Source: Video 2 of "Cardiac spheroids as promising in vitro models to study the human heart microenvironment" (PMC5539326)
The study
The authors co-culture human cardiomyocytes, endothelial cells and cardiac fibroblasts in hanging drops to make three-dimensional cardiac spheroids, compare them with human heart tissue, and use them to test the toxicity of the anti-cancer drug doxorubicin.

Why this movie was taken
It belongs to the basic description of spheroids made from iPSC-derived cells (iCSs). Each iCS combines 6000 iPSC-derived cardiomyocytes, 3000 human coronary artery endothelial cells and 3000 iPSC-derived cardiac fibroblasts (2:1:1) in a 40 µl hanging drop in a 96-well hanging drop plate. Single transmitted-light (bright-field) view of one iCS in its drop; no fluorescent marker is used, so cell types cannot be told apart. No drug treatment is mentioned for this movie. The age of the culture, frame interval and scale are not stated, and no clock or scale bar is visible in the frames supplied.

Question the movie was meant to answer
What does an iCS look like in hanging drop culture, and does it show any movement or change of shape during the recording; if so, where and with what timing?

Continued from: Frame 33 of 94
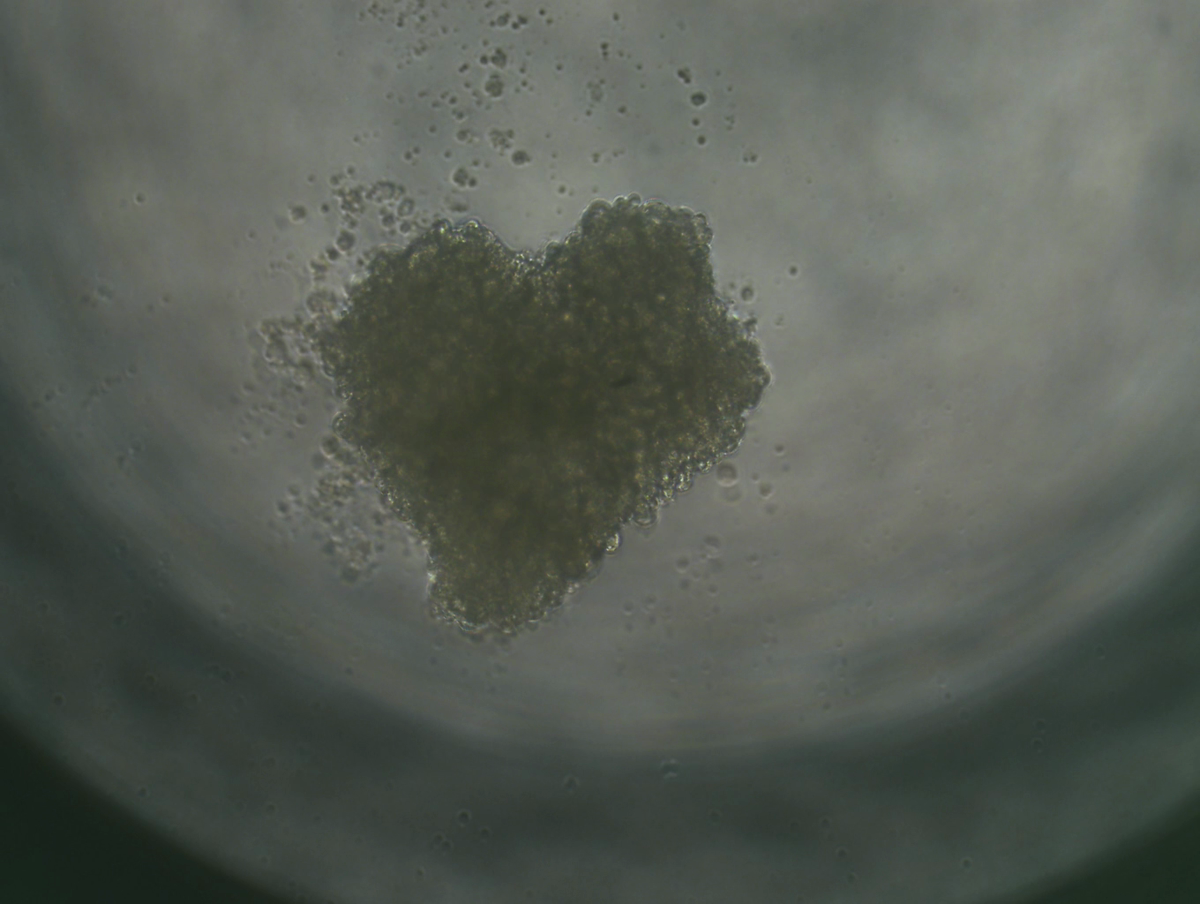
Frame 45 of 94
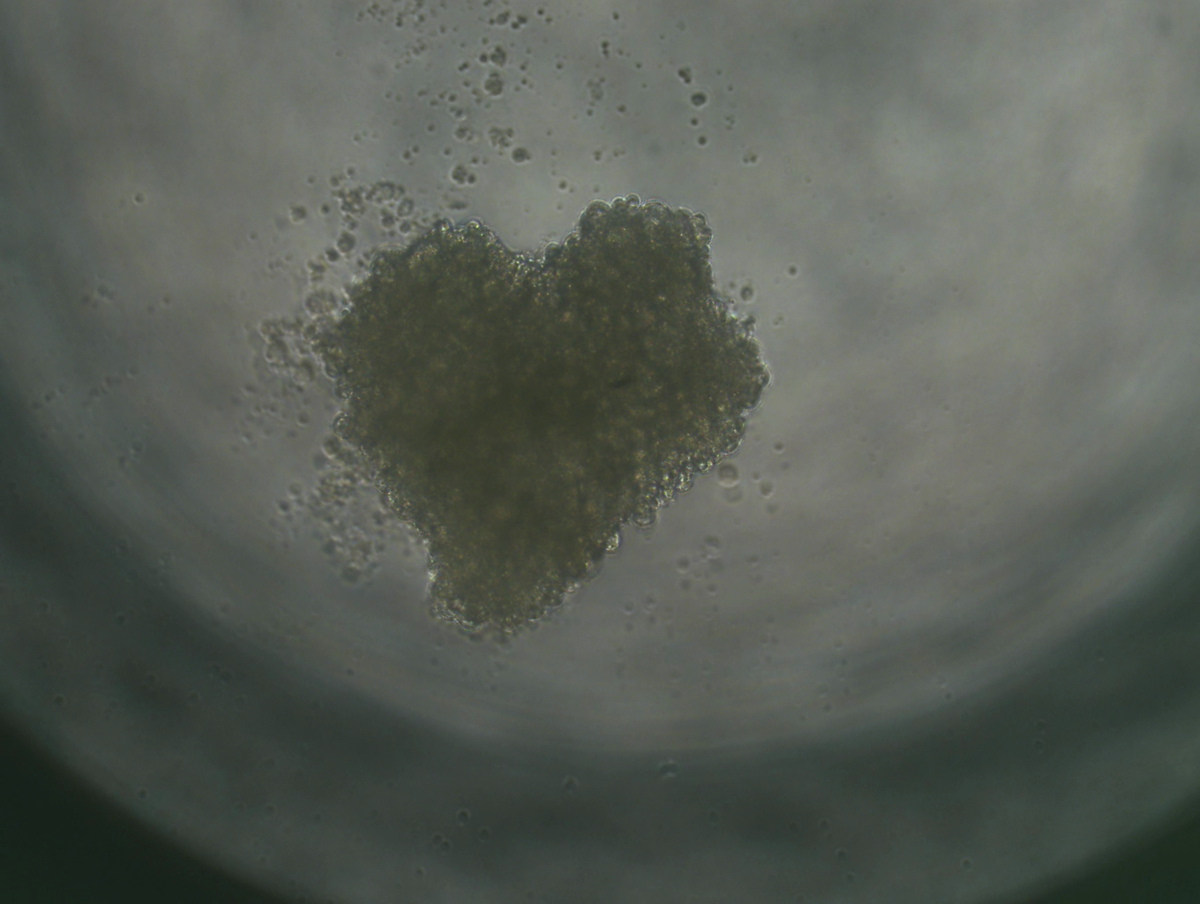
The spheroid rests between probable beats, but its rest begins with slow recovery. The right lobe, right-hand tip and side of the left lobe creep inward through the last quarter of the added width, most of it within two frames and the remainder over about ten more, until the outline stops changing. The cleft and lower right rim hold their shape. No third excursion occurs in any frame of the interval. Small changes in grain late in the rest come without edge movement, so I do not read them as activity.

A fast return followed by a slow tail is what a viscoelastic tissue would do: cross-bridges detach quickly, while matrix and non-muscle cells probably yield and recover more slowly. A slow final phase of calcium removal would look the same. The tissue reaches a stable outline, with no visible compaction. If the earlier spacing holds, the next outward shift should come within a few frames; a much longer pause would point to irregular firing.

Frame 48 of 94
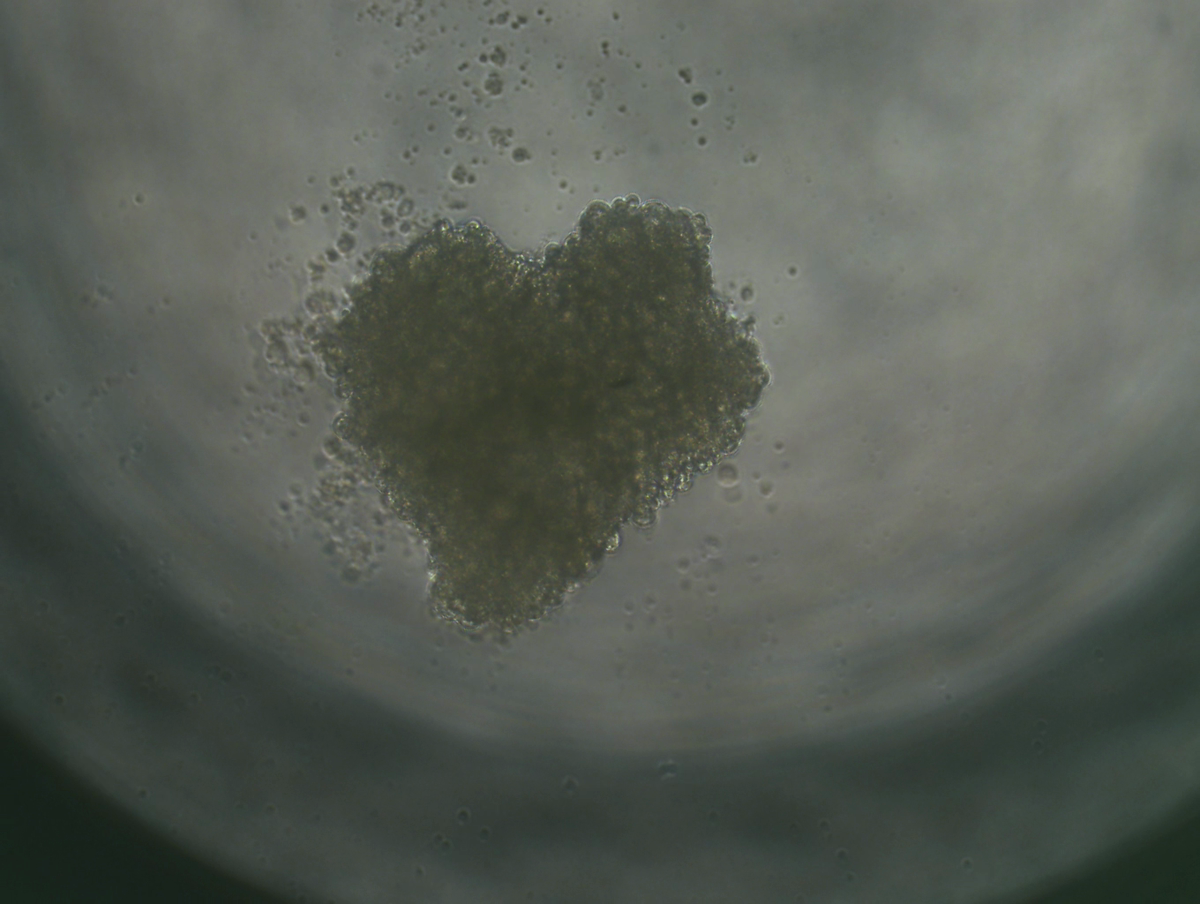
The spheroid shows no clear third beat when one was due. If the first spacing had held, the right lobe and right-hand tip should have moved outward again at about frames 45 to 47, yet both keep their inward, resting outline. The rounded cells along the top of the lobe and the lower right rim also keep their places relative to the loose cells. The grain and the dark inclusion vary slightly, but without a clear shift of the edge, so I do not count this as a twitch.

The cardiomyocytes may simply be taking a little longer to reach threshold, as immature pacemaking often varies from beat to beat. They could also have fired too weakly, or in too few coupled cells, to deform the tissue, or twitched between frames. One late beat does not establish irregular firing. The unchanged outline still shows no lasting deformation or compaction.

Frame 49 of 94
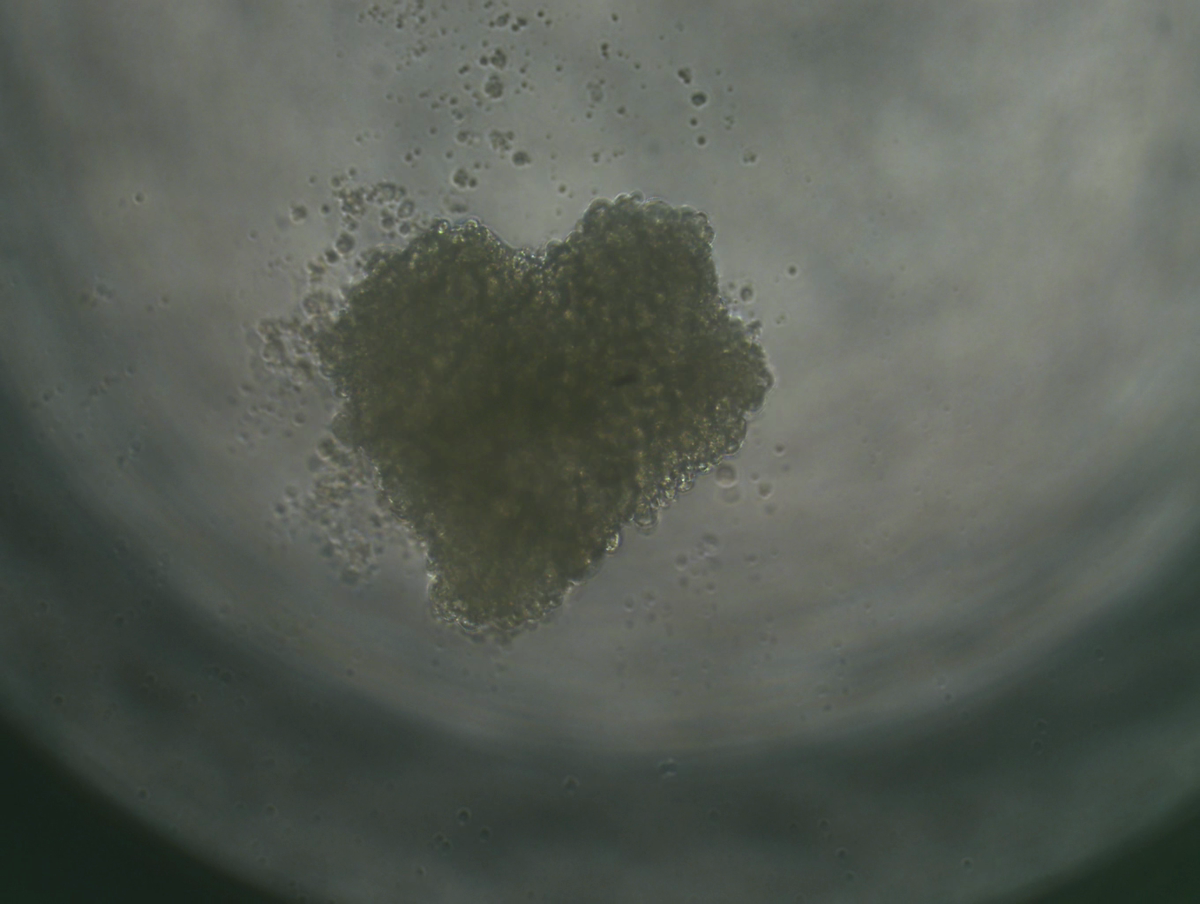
The spheroid makes its third outward excursion, the repeat that was missing, and this strengthens the case for spontaneous cardiomyocyte beating. In one frame step the right lobe, the right-hand tip and the side of the left lobe move outward again, widening the tissue by about 2%. The top of the left lobe shifts less, mainly sideways, and the rounded cells on the lower right rim hold nearly still. The dark inclusion shifts toward the top of the right lobe, so the deformation reaches the interior. Grain softens in both lobes, probably because tissue moves in depth, and loose cells above the cleft move toward the tissue.

This beat comes about 17 to 19 frames after the second, against 14 to 16 before. The frame 48 pause was therefore more likely a slightly late beat than a missed one. Somewhat variable pacemaker timing could explain that, though two intervals are too few to measure it. Spread on both sides at once suggests coupled cardiomyocytes acting through much of the tissue, not in the right lobe alone; the pacemaker site remains unknown.

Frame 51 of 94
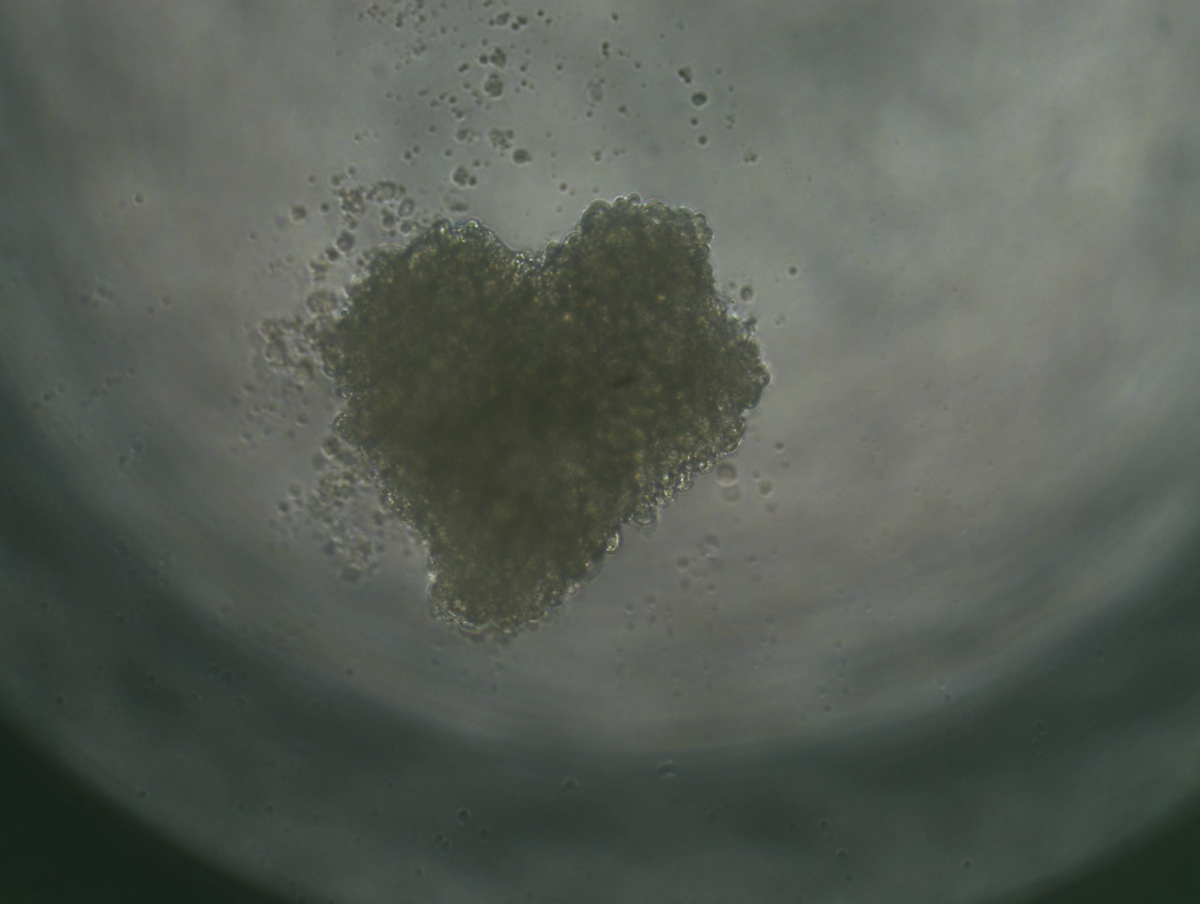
The spheroid reaches the end of its third probable beat and relaxes. The right lobe stays out, or moves slightly further, for one frame step while the side of the left lobe and the right-hand tip begin to return; in the next step all three draw clearly inward. About a fifth of the added width is still to be recovered. The dark inclusion shifts back with them, while the lower right rim holds still. Rounded cells along the top of the right lobe sharpen again, as they did when the second excursion ended.

The sequence matches the second cycle, as expected if a similar calcium transient drives each twitch and elastic recoil restores the tissue once cross-bridges detach. Three reversible cycles with the same pattern make spontaneous cardiomyocyte beating the best explanation, although bright-field shows neither calcium nor voltage. Most of the outward movement fits within one frame step and the return takes two or more, so relaxation is probably slower than contraction, but frames this coarse cannot give either speed.

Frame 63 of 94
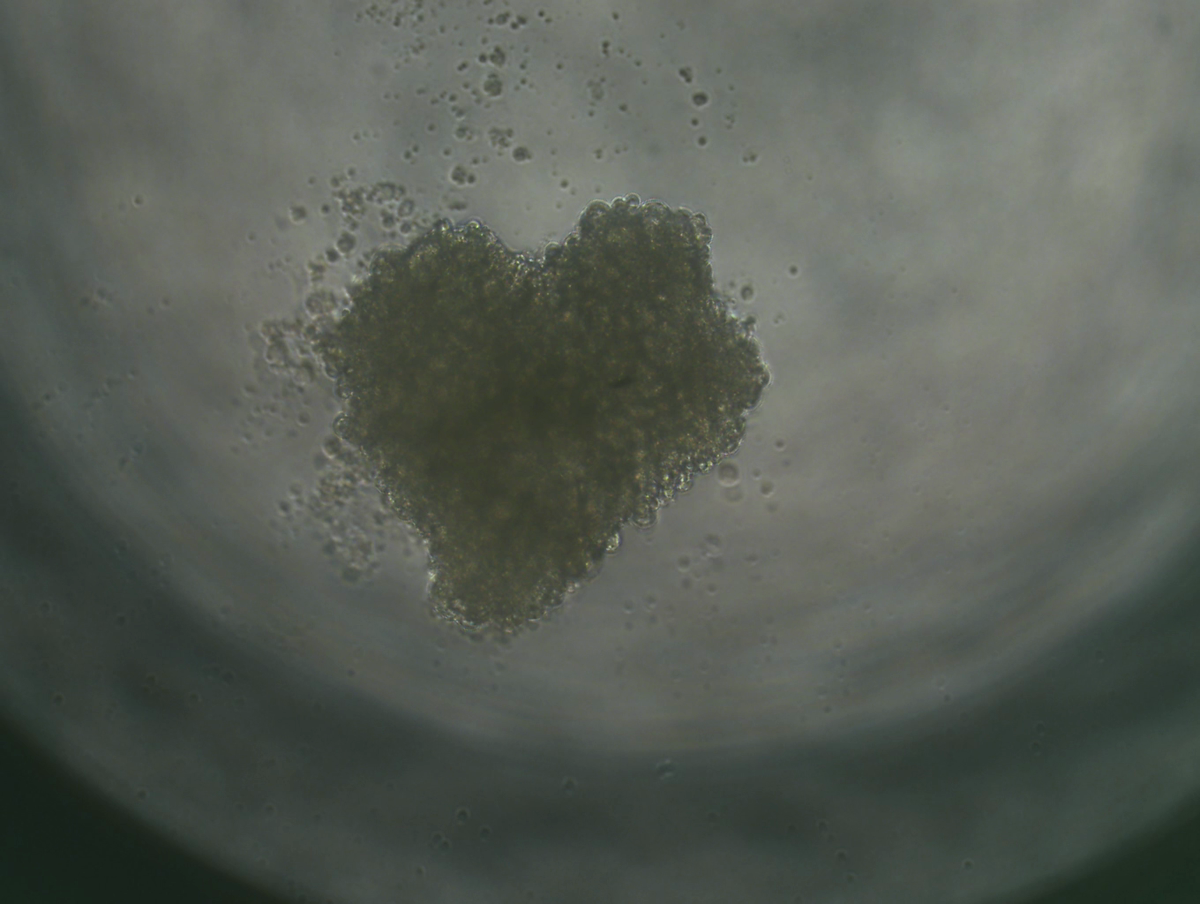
The spheroid settles into rest after its third probable beat. The right lobe, right-hand tip and side of the left lobe creep back through the last fifth of the added width, quickly at first and then over about ten frames, and by the current frame the outline is steady. The cleft and lower right rim keep their shape, and rounded cells along the top of the right lobe are distinct. A faint softening at frame 61 affects empty medium as well and moves no edge, so it is not a twitch.

This slow tail also followed the second beat, so it is probably a property of the tissue: elastic and viscous recovery once the cardiomyocytes have relaxed. In other work, iPSC-derived cardiomyocytes often have little inward-rectifier potassium current (IK1) to hold the resting voltage [PMC4315032], although the shortage is not universal, particularly in engineered 3D tissue [PMC5918194]. With little IK1, small inward currents could bring cells to threshold without a stimulus, which may be happening here, unseen. The two earlier intervals put the next outward shift at about frames 63 to 68, so its absence so far is not a missed beat.

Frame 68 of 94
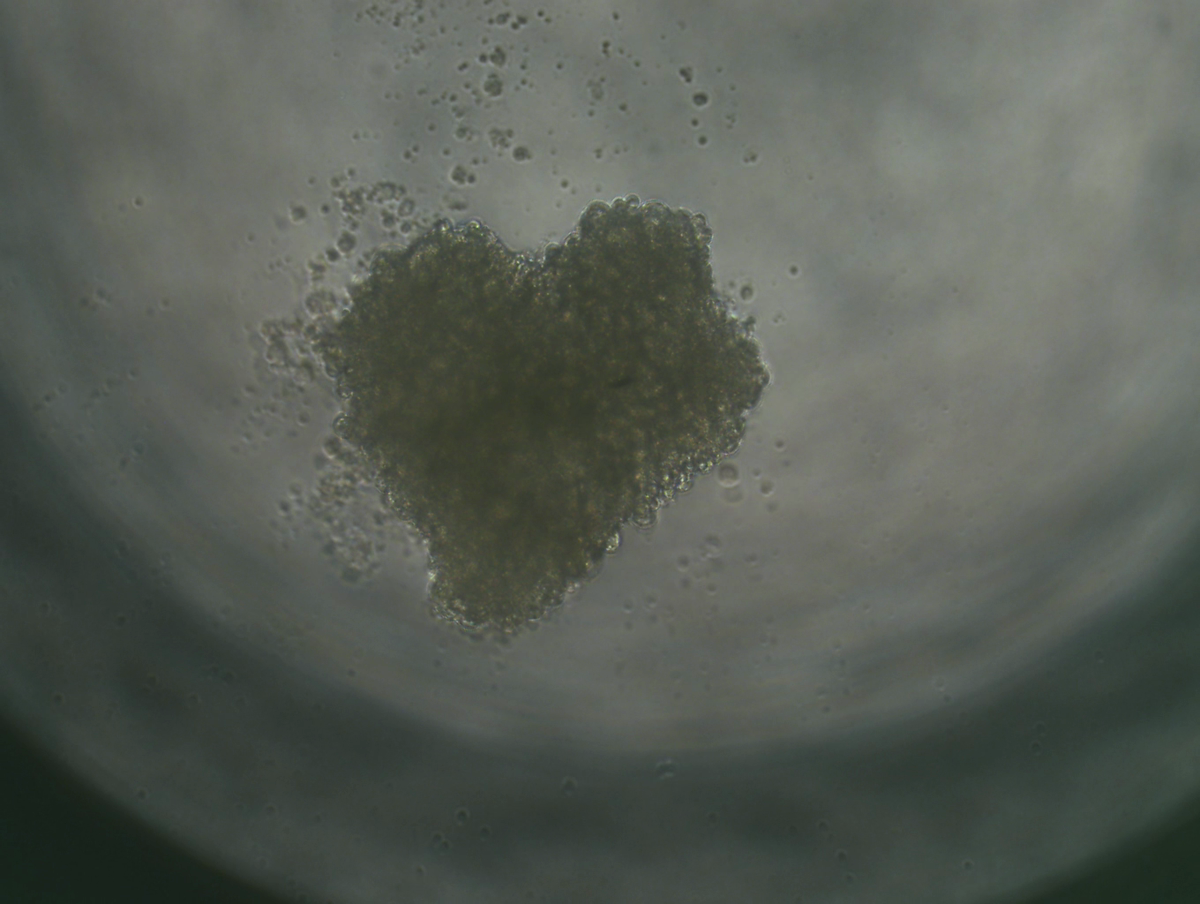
The spheroid rests through frame 67, and frame 68 may hold the very start of its fourth beat. Until then the right lobe, right-hand tip, side of the left lobe and dark inclusion keep their inward positions. In the last frame step the grain softens slightly in both lobes and around the cleft, while loose cells to the side of the spheroid stay as sharp as before, and the tissue widens by about a tenth of a percent. A small widening with softening also came at frame 15, just before the first clear excursion, but this change is close to the limit of what can be resolved.

The cardiomyocytes have now been quiet for about as long as the longest earlier interval, 17 to 19 frames, so a beat is due. Probably their spontaneous depolarisation has taken slightly longer to reach threshold, and small differences in pacemaker current or calcium release could lengthen the wait. A weak or poorly spread beat could also look like this. The outline shows no compaction.

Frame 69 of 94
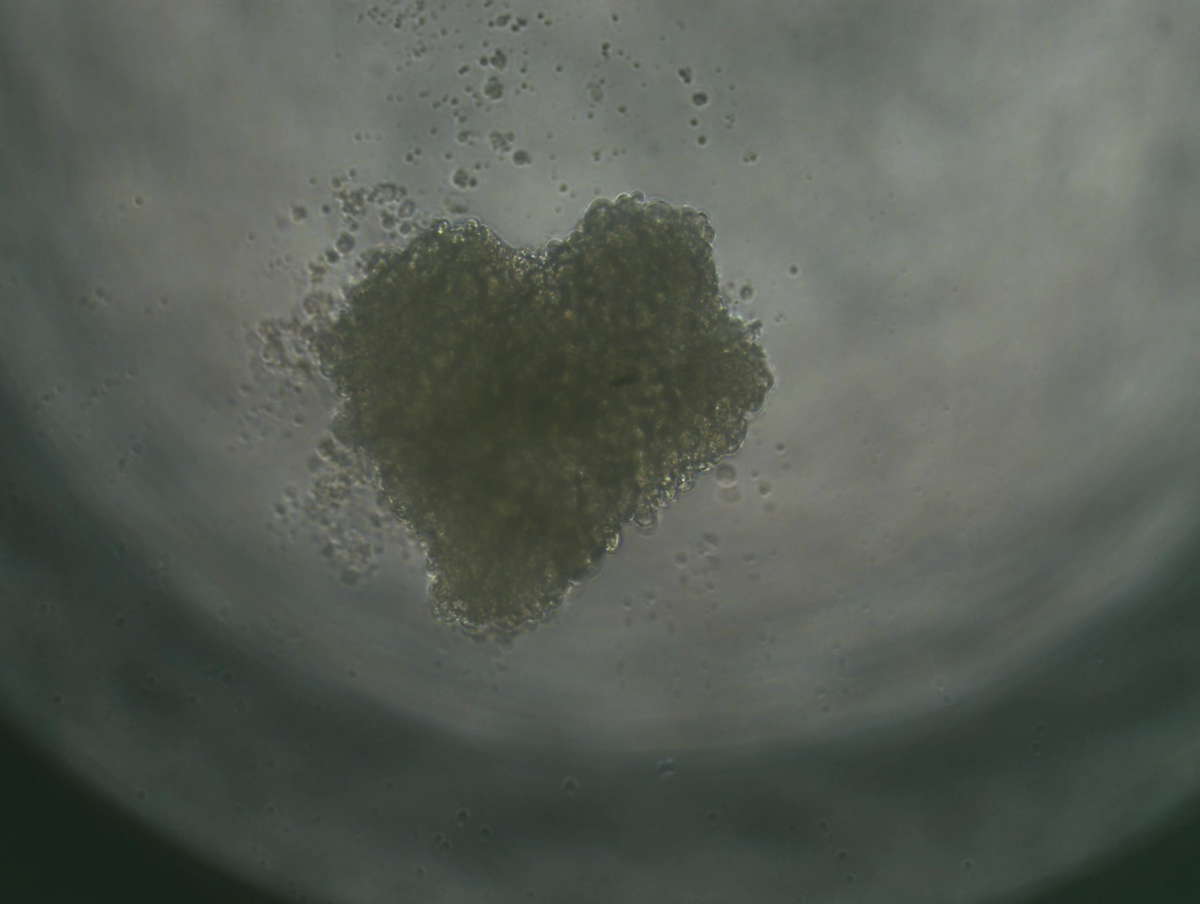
The spheroid beats a fourth time, so the quiet spell before it was a longer wait, not a failed beat. In one frame step the right lobe, the right-hand tip and the side of the left lobe move outward, widening the tissue by about 2.5%. The dark inclusion shifts toward the top of the right lobe, the top of the left lobe moves less, and the rounded cells on the lower right rim hold nearly still. Loose cells beside the left lobe move out with it, while those above the cleft and beside the lower right rim shift toward the tissue. Drift of the whole drop cannot do that; the deforming tissue is probably displacing medium around them.

This beat comes about 20 frames after the third, following intervals of about 14 to 16 and 17 to 19. The cardiomyocytes may be slowing, perhaps through cooling or slower pacemaker depolarisation, but three intervals cannot separate a trend from ordinary variation. The repeated two-sided pattern supports contraction of coupled cardiomyocytes, without locating the pacemaker.

